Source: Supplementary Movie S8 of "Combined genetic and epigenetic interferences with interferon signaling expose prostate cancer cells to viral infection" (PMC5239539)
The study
The authors use the human prostate cancer cell line LNCaP, which carries mutations in the interferon-signalling kinase JAK1, to ask how interferon and drugs that modify epigenetic silencing bear on infection by RNA viruses.

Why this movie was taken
It is one of eight live recordings of infection under different treatments, all taken with the same exposures. If it is S8, cells were treated with the histone deacetylase inhibitor trichostatin A (TSA, 0.1 µM) for 24 h, with interferon alpha (200 U/ml) added 4 h before infection, and both kept during infection. The virus is human metapneumovirus engineered to express GFP (multiplicity of infection 0.5), described as non-lytic in these conditions. Grey is the transmitted-light image of the cells; green is GFP made in infected cells. Single panel, 10x air objective, stated interval 10 min; the printed clock runs from 00:00:00 to about 24:40:00. Scale bar 100 µm.

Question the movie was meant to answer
Under this treatment, does GFP signal appear in the cells, when, in how many, and how does it change over time?

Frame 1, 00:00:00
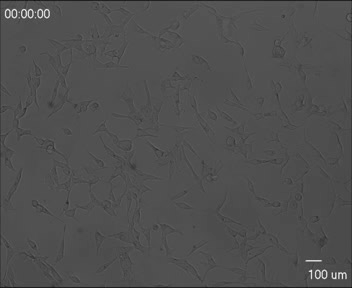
These LNCaP prostate cancer cells are the potential hosts for human metapneumovirus, an RNA virus whose own polymerase transcribes its genome in the cytoplasm. GFP is encoded in that genome, so a cell should glow only after the virus has entered, been transcribed and had its messages translated. At a multiplicity of 0.5, roughly 40% of cells would receive an infectious particle if all were equally permissive.

Normally, interferon alpha binds its receptor and JAK1 and TYK2 activate STAT1 and STAT2, which switch on antiviral genes. LNCaP carries JAK1 mutations, so this relay is expected to be weak. If this is the TSA plus interferon recording, the test is whether blocking histone deacetylases, which generally loosens silenced chromatin, lets cells mount a defence or instead leaves them permissive.

At clock zero the cells are attached and sparse, mostly spindle-shaped or branched with long thin processes, some touching in loose networks, with a few rounded cells that could be dividing, poorly attached or dying. Most therefore look viable after pretreatment. No cell shows detectable GFP. That is expected if infection has just begun, since viral gene expression and GFP maturation take hours, so it does not yet distinguish protection from delay.

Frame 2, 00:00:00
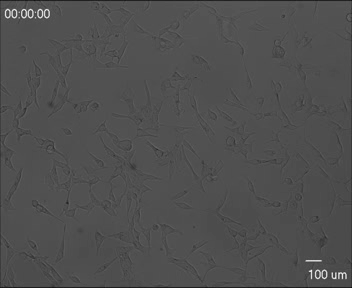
The LNCaP cells have not visibly changed: the clock still reads 00:00:00, the same cells keep their spindle or branched shapes and their contacts with neighbours, and none shows detectable GFP. With no recorded time elapsed, this is effectively the same starting state and adds no evidence about whether the treatment protects the cells.

What it does give is a firm baseline. Because the cells start without detectable GFP, any later glow can be credited to new viral gene expression rather than to autofluorescence bright enough to see at this exposure. Cells may already be carrying bound or entering virus, but the reporter cannot show those steps, since it depends on the viral polymerase making messages that the cell then translates.

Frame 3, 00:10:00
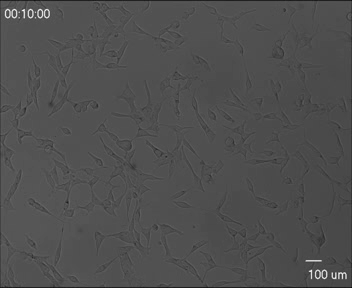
The LNCaP cells are still attached and actively remodelling their edges, and none shows detectable GFP ten minutes in. Most keep their spindle or branched form and their neighbours, but processes within the loose networks shift slightly and some contacts rearrange. That is a plausible pace for actin-driven protrusion and retraction, and it suggests the treated cells remain metabolically active. Several bodies that looked rounded at clock zero now look flatter, with more angular outlines. They may be re-spreading after the handling of infection, though a focus change between the frames also sharpens outlines and could account for part of this.

The lack of GFP says nothing yet about protection. In related RNA viruses, fusion, the first round of transcription, translation and GFP folding together take hours. Any virus inside these cells would probably be at entry or early transcription, steps the reporter cannot show.

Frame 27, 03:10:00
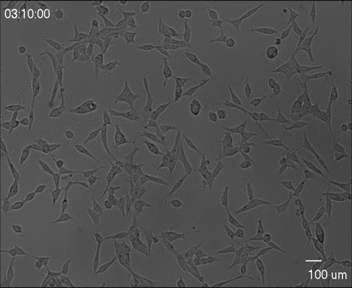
The LNCaP cells are migrating, rearranging contacts and apparently still dividing, while no infected cell makes detectable GFP by 03:10. Spindle-shaped cells shorten, swing and extend processes, so the loose networks break and re-form over tens of minutes, as expected from continued actin-driven protrusion and adhesion turnover. Near the right edge, one cell draws in and stays rounded for about an hour or more before two touching round bodies take its place, most simply read as mitotic rounding followed by cytokinesis. If TSA is present, it has not fully arrested the cycle at this dose, although HDAC inhibitors often slow it.

Other rounded pairs are weaker evidence. Those near the top and at upper right are already paired within about the first hour, without a clearly visible parent. The pair right of centre is not a division: two separate spindle-shaped neighbours each round up and touch by about 02:20. Other cells become large, round and granular without splitting, so they could be in mitosis or stressed.

Three hours is probably still within the lag for viral transcription, translation and GFP maturation, so the absence of signal cannot yet separate protection from delay.

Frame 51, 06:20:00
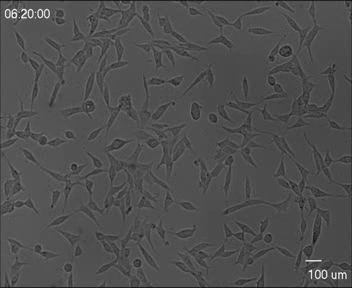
The LNCaP cells keep crawling and re-forming contacts, and no infected cell makes detectable GFP by 06:20. HMPV is a slow-growing virus in many cell lines, so six hours may still fall within the lag. Early transcripts or GFP below this exposure's threshold remain possible, and protection is still unproven.

Rounding is reversible in several cells. The rounded pair near the top flattens back among the spread cells, as daughters rebuilding adhesions after cytokinesis would. In the pair right of centre, one member becomes spindle-shaped again while the other stays round; these were separate neighbours before they rounded, so this shows loss and recovery of adhesion rather than division.

Two large granular cells behave differently. The central one stays compact without splitting for three hours, while the upper-right one briefly becomes angular, then rounds again. This is long for ordinary mitosis, so stress, mitotic delay or failed division is likelier; HDAC inhibitors can cause such defects, but no untreated comparison is shown. One star-shaped cell left of centre contracts into a bumpy, granular body within the last half hour, possibly early death or rounding, though neighbours remain well spread.

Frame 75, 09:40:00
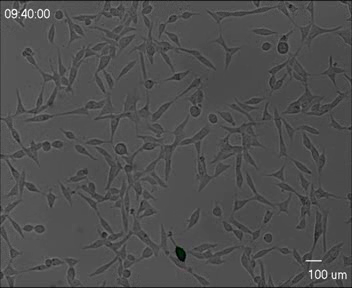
The first LNCaP cell has now switched on viral gene expression: near the bottom centre, one spindle-shaped cell darkens from about 08:30 and carries faint GFP by 09:40. The darkening is probably the overlay replacing grey pixels with weak fluorescence, so detectable GFP likely began around 08:30. In this cell the viral polymerase is making messages and host ribosomes are translating them. The cell shortens into a compact lozenge but keeps a thin process.

It is one cell among roughly two hundred, far below the 40% expected to receive virus. It may have taken up several particles, or lack a defence its neighbours have; slower infections elsewhere remain possible, so this does not yet show protection.

Other cells keep migrating and rearranging contacts. The large granular cell at upper right is still round and undivided, favouring mitotic delay or stress. The contracted star-shaped cell left of centre appears to have re-spread, so my suggestion of early death now looks unlikely.

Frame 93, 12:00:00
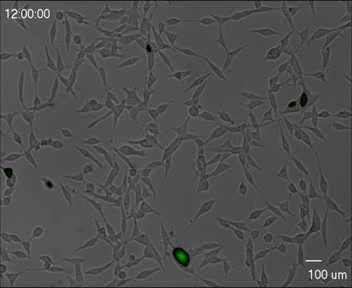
Viral gene expression is now starting in more LNCaP cells, so about six make detectable or incipient GFP by 12:00. The first infected cell glows much brighter, consistent with viral genome copies and messages building up; its broadening outline is probably glow spread, because a thin process still runs out from under it. The left-edge cell darkens from about 10:20 and turns faintly fluorescent by 12:00, supporting my reading of darkening as weak GFP. At upper right one cell darkens by 11:00 and its neighbour by 11:40; an isolated cell at left starts between them, by about 11:20, and one near the top by 11:50.

These cells are scattered far from the first, so most are probably input-virus infections with different lags. The adjacent pair could be sisters, separate infections or local transfer. Interferon has not blocked infection completely, though most cells remain negative.

The large granular cell at upper right re-spreads without visible division, suggesting recovery or mitotic slippage. A GFP-negative cell at left breaks into small round bodies from about 10:40, probably apoptosis, so visible infection does not explain its death.

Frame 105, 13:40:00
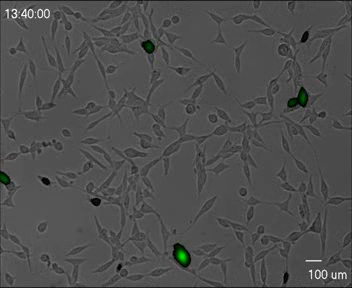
Viral gene expression is spreading across the population as more LNCaP cells come out of lag, bringing the total with detectable or incipient GFP to about ten of roughly two hundred. Four more cells darken between about 12:30 and 13:20: one at upper right, one left of centre and two near the bottom. Most are not touching a bright cell, so staggered input infections remain likelier than local spread.

The top cell and the upper-right pair pass from dark to clearly fluorescent, supporting darkening as early GFP. The isolated cell at left stays dark throughout, so accumulation rates differ, perhaps through viral dose or host defence. The first cell is brightest and still intact, with no sign of lysis.

Near the top, two GFP-negative spindle cells joined by a long taut thread draw together between 12:00 and 12:20 and become a round pair. Contraction of a persistent bridge would explain this; they may be sisters still linked after an earlier division, but no division is seen here. The large granular cell at upper right has rounded again, which weakens my earlier suggestion of recovery or mitotic slippage; repeated rounding fits stress better.

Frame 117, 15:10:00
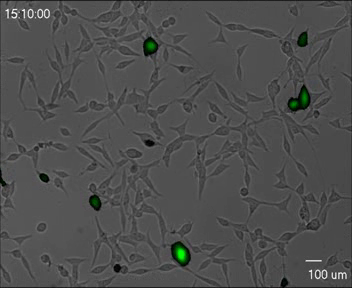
Infected LNCaP cells are moving from the first trace of viral gene expression into steady GFP accumulation, while new infections appear only slowly. The left-of-centre cell turns from dark to fluorescent by about 14:00 and keeps brightening; the upper-right cell brightens too, and the isolated left cell, dark until now, follows by about 14:20. Its slower start thus delayed expression rather than stopping it. Viral dose or residual host defence could set these differences.

Only one new cell begins darkening, near the centre at about 14:20, bringing the cumulative total to about eleven; two near the bottom remain dark. This cell touches no visibly infected neighbour, so a late input infection is plausible. A GFP-negative spindle cell pulls its body along its own long process until it lies close to the brightest cell, without lighting up, but recent transfer would still be hidden by the lag.

The first cell stays intact, consistent with non-lytic infection. The large granular cell at upper right flattens again, so its rounding looks reversible; the cause remains unclear.

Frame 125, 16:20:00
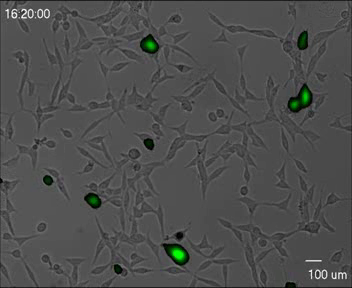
Viral gene expression is advancing in infected LNCaP cells faster than new cells are joining. The central cell passes from dark to faint GFP by about 15:40 as it becomes compact, the lower-left cell of the two near the bottom follows by about 16:00, and the lower-right one shows faint GFP while leaving the field. These late starters thus repeat the earlier sequence, which fits delayed viral expression rather than abortive infection.

One new cell, just above the brightest one, begins darkening by about 15:50, bringing the cumulative total to about twelve. It is the spindle cell whose body drew close only about an hour earlier. HMPV can pass between touching cells through actin-based extensions in airway cells [PMC5040343], but an hour is far shorter than the first cell's lag of over eight, so transfer after the bodies met is unlikely. Its long thin process had already reached toward the bright cell since about 10:20, so earlier transfer is possible, though a late input infection is at least as likely.

The brightest cell draws out a pointed process and stays intact, so heavy expression has neither lysed it nor abolished its shape changes. Most cells remain negative.

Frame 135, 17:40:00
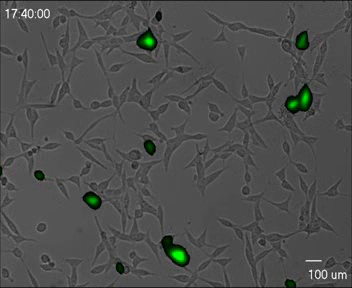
Viral gene expression keeps building in the infected LNCaP cells, with only one clearly new start, bringing the total to about thirteen. The cell above the brightest one touches it by about 17:00 and passes from dark to faint GFP over the following half hour or so. HMPV's fusion protein can join cells in other systems, but the sharp brightness step between these two argues against open cytoplasmic mixing, which would even out GFP within minutes. Contact, with some signal overlap, is likelier.

The new starter darkens from about 16:40 and is one of the two cells of the round pair near the top; its partner stays negative, so close apposition has not made the two match. The bright top cell lies near, but it has glowed for only about four hours, short against the first cell's lag of over eight, so late input infection fits better than local spread.

The isolated left cell migrates while trailing a thin process. Near the centre, a cell that rounded beside a smaller round neighbour briefly becomes oval; the two were separate before rounding, so this is not evidence of division. Most cells remain negative, and no infected cell lyses.

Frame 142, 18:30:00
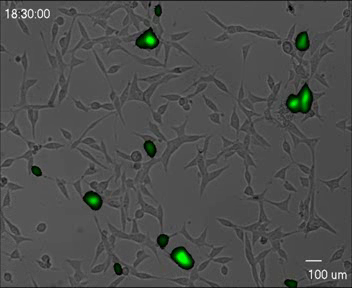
The two adjoining infected LNCaP cells near the bottom draw their bodies apart, so they had touched without fusing into one stable body. They still abut at 18:00, but a gap opens by 18:20, crossed only by a thin strand without detectable GFP, probably a retraction fibre or fine process. The brighter cell is intact and its neighbour still much dimmer. That strengthens the case against open cytoplasmic mixing, although contact could still have passed virus. The dim cell also keeps a thin process toward an uninfected-looking neighbour, so it is still adhering and remodelling.

The late starter near the top turns from dark to faintly fluorescent by about 18:00, again fitting delayed viral expression. Two small dark patches are probably further early GFP: one on a cell at the upper right edge from 17:50, with no visibly infected cell touching it, and one at the top edge beside the late starter from about 18:20. If both are starts, the total reaches about fifteen.

The left-edge infected cell leaves view, so its loss is migration rather than clearance. Most cells remain negative and spread.

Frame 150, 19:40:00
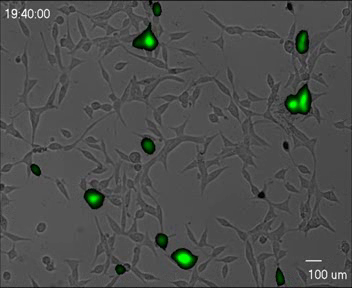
Viral gene expression is still starting in individual LNCaP cells this late, bringing the total with detectable or incipient GFP to about seventeen. One cell right of centre begins darkening at about 18:30, and another, below the bright upper-right pair, follows at about 19:00. The speckled patch at the upper edge becomes solidly dark, supporting early GFP rather than debris, and the dark patch beside the late starter at the top edge grows.

Neither new starter visibly touches a bright cell, so contact spread is not required. Slow input infections remain possible. However, these starts come about ten hours after the first glow, so infection by newly released virus is also plausible.

The lower-right infected cell moves back into view as a GFP-positive spindle, showing that its earlier departure did not mean death or clearance. The dim cell near the brightest one loses contact with its uninfected-looking neighbour but keeps a short process, and no infected cell lyses. Interferon has still not stopped new expression, although most cells remain negative.

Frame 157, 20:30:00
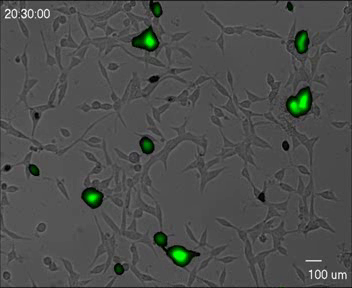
Viral gene expression is now starting in LNCaP cells at a faster pace: about four more darken within 50 minutes, bringing the cumulative total to about twenty-one. One cell above centre begins by 20:00 and is compact and dark by 20:20, and a left-edge cell begins at about the same time. A second cell above centre and one at left follow by about 20:20. The intervals since 13:40 gave only one or two starts each, although the first wave, with nine starts between about 10:20 and 13:20, was also brisk. Coming almost twelve hours after the first glow, this rise fits a second round of infection from released virus, but four cells are too few to exclude chance clustering of slow input infections, and none clearly touches a bright cell.

The upper-edge cell turns faintly fluorescent, confirming early GFP. The two cells right of centre remain dark, still in slow accumulation. The brightest cell lengthens and meets its dim neighbour again through a narrow process by 20:30. Their GFP levels stay unequal, so this looks like renewed contact rather than open fusion. No infected cell lyses.

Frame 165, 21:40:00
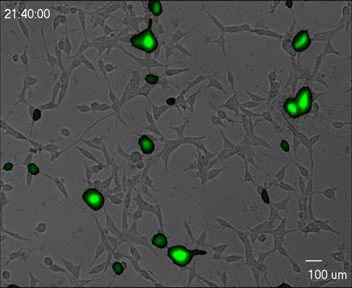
Viral gene expression is maturing in the late-starting LNCaP cells, but few new cells join. The two cells right of centre pass from dark to faint GFP by about 21:00, as do the left-edge cell and the compact cell above centre. The cell at left follows more gradually. These cells confirm that the late dark starts were real infections. The second cell above centre rounds up but is still dark, so accumulation rates differ here too.

No cell inside the field clearly begins darkening. The GFP-positive bodies at the bottom edge may have moved into view, one perhaps the lower-right cell returning. My suggestion of a quickening second round therefore needs caution; the four starts by 20:30 may have been a small cluster.

The brightest cell separates from its dim neighbour by 21:40, with GFP still unequal, again arguing against fusion. The bright top cell extends a long process upward. Heavily infected cells thus keep remodelling without visible lysis, and most cells remain negative.

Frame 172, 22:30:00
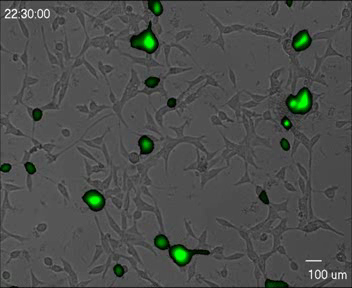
One infected LNCaP cell splits off part of its GFP-filled cytoplasm. In the bright upper-right pair, the smaller cell stretches into two bright lobes by 22:00, and by 22:20 a small separate body lies below it, leaving the parent lobe smaller. This body is bright from the start, without the slow dark-to-faint rise of new infections, so it inherited GFP rather than starting viral expression itself. Division is possible, since infected cells can still divide in other systems, but the unequal sizes and absence of clear prior rounding also fit a shed fragment or early apoptotic breakup. The remaining pair keeps its GFP, so outright lysis is unlikely.

No cell inside the field clearly starts viral expression, again arguing against a rapidly accelerating second round. The second cell above centre turns faintly fluorescent, confirming slow accumulation, and a broad GFP-positive cell moves in at the bottom edge. The brightest cell touches its dim neighbour again, still with unequal GFP. Most cells remain negative.

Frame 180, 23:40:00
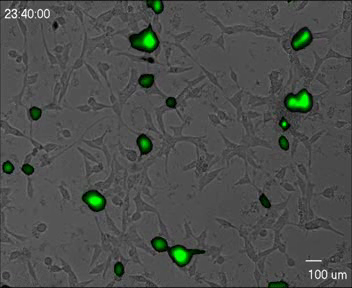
Viral gene expression is probably starting in two more LNCaP cells, bringing the cumulative total to about twenty-three. A spindle-shaped cell just below the bright top cell darkens from about 23:00, and an isolated cell at upper left follows by about 23:20. Neither yet shows clear GFP, so both are tentative. The first lies near a cell that has glowed for about eleven hours, longer than the first cell's lag of over eight, so local spread is now plausible on timing. The second has no visibly infected neighbour, which fits released virus or a very late input infection.

The brightest cell stays joined to its dim neighbour throughout these 70 minutes, yet their GFP remains unequal, and the dim cell brightens only gradually, without a jump. This is further evidence against open fusion, while the brightest cell's long process shortens.

The body split from the upper-right pair keeps its GFP but remains small and angular, favouring a fragment over a normally re-spreading daughter. The parent pair remains bright without obvious lysis, and most cells are still negative.

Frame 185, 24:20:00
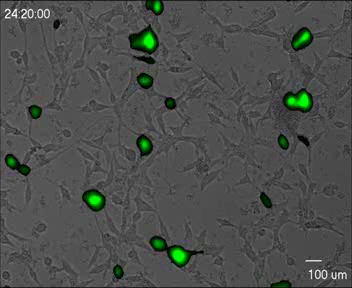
The small body shed from the upper-right pair is lost: it stays bright until 24:00 and is gone by 24:20. No viable daughter cell would be expected to lose its GFP so fast, so this strengthens the fragment reading; it probably detached or burst and leaked, though uptake by a neighbour or rejoining its parent unseen is possible. The pair itself remains bright, so this is not lysis of the infected cells.

Viral gene expression is meanwhile starting in one more LNCaP cell, which darkens from about 24:00 below that pair, bringing the cumulative total to about twenty-four. This elongated, granular cell had lain against the fragment for over an hour and sits among long-infected cells, so local spread is plausible, but no transfer is visible. The spindle cell below the bright top cell darkens over more of its body, and the upper-left cell persists as a solid dark body, supporting both tentative starts.

At the left edge, two infected cells come into contact by 24:00 and keep distinct outlines. About a tenth of the population has expressed GFP after a day, so the treatment has not prevented infection; this recording alone cannot show whether it reduced it.

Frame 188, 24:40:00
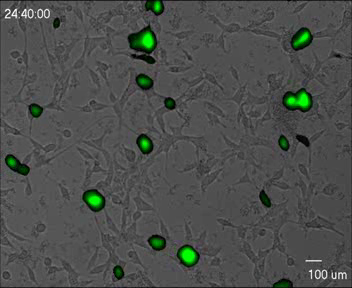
The brightest infected LNCaP cell breaks its contact with the dim neighbour and pulls its body toward its long process. The gap is open by 24:30, and by 24:40 the process has been taken up and the cell is round, with GFP in both cells still unequal. Actin-myosin contraction with loss of adhesion would explain this. Rounding could be part of migration, early mitosis or stress, but retained GFP shows that sixteen hours of expression has not lysed the cell.

The upper-left cell turns faintly fluorescent, confirming its tentative start, and the spindle cell below the bright top cell shows a trace of GFP. A small dark patch on a process-bearing cell at the right edge, seen only at 24:40, may be another start, making about twenty-five. At the left edge the two touching infected cells broaden their contact but keep a notch and unequal GFP, so fusion is not shown.

Infection is thus still starting at the end, in a minority of cells, with most negative.

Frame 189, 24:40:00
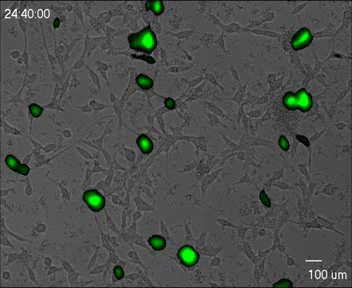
The LNCaP cells show no visible change: the clock still reads 24:40:00, with the same infected cells, GFP levels and contacts. The small dark patch at the right edge is therefore not independently confirmed as a new start, and the brightest cell's rounding cannot be followed further.

The endpoint is a population in which roughly a tenth of cells express viral genes, from barely detectable to very bright, while most neighbours remain negative, spread and connected. Staggered start times explain part of that range; viral dose and uneven host defence probably add to it. Residual interferon signalling, TSA effects or limited viral entry could each keep the rest negative, and this recording alone cannot separate them. The brightest cells are at the ceiling of the display, so the true range of viral expression is wider than it looks.

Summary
LNCaP cells host a virus whose cytoplasmic polymerase transcribes a GFP-carrying genome, so fluorescence reports viral gene expression after entry and translation. Interferon normally opposes this through JAK1, which is mutated here. TSA could alter defence genes by blocking histone deacetylases.

From 00:00 the cells crawled and remade contacts; one cell that rounded and became two by 03:10 suggests division continued, but several other round pairs were separate neighbours that rounded side by side. The first infected cell darkened at about 08:30, probably incipient GFP, and was faintly fluorescent by 09:40. About six cells were positive by 12:00, ten by 13:40, thirteen by 17:40 and twenty-one by 20:30. About twenty-five had started by 24:40, including tentative ones. Early starts were scattered, fitting input virus with different lags. Later starts could be slow input infections, released virus or local spread, which the movie cannot separate.

GFP accumulated gradually within cells. Infected cells kept moving and changing shape, and none clearly lysed, although one GFP-filled fragment was shed and lost between 22:20 and 24:20.

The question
Yes, GFP appears. It is absent at 00:00, present in one cell by 09:40 and in about thirteen by 17:40. At 24:40 about twenty-three remain in view, roughly a tenth of the population. Most early cells brighten for hours, late ones stay dim, and starts continue to the end. Losses from view were mainly migration, with no visible clearance.

The movie answers when, how many and how signal changes clearly, within its detection threshold. It does not by itself show restriction. In the companion recordings, identified by file order, TSA alone ends with about nineteen positive cells and much the same GFP area (about 3% of the field), untreated cells with roughly forty (8%), and interferon alone with over a hundred in a denser field (24%). So infection was not prevented, TSA may go with less infection, and adding interferon to TSA made no obvious difference. These are single fields that differ in density and scale bar, so this is a comparison, not proof.

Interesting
1. Infected cells touched without evening out their GFP. The brightest cell and its dim neighbour met and parted repeatedly between 17:00 and 24:40, at times with only a thin strand between them, and the dim cell brightened without a jump. HMPV fusion protein is probably not joining them, perhaps because it is uncleaved, scarce or untriggered; its need for trypsin or low pH depends on the strain [PMC4620442]. Confidence is fairly high for this pair. Test with a membrane dye, cytoplasmic mixing assays and added trypsin.

2. Onset ranged from about 08:30 to beyond 24:00, and most cells stayed negative. Viral dose, uneven defence, released virus or direct cell-to-cell spread, known for HMPV in airway cells [PMC5040343], could explain this. The dim neighbour lit up only about an hour after its body reached the brightest cell, too soon for transfer at that meeting. The spread in onset is certain, its cause is not. Test by blocking re-infection with neutralising antibody, and by single-cell measurement of viral RNA and interferon-stimulated genes.

3. GFP-negative cells look increasingly granular, with debris around the upper-right bright pair from 21:40. The bare substrate also becomes speckled from about 23:00, so settled debris or focus drift could account for much of it; bystander death, drug toxicity or undetected infection remain possible. Confidence is low. Test with caspase and membrane-integrity dyes in infected and mock-infected cultures, with and without drugs.

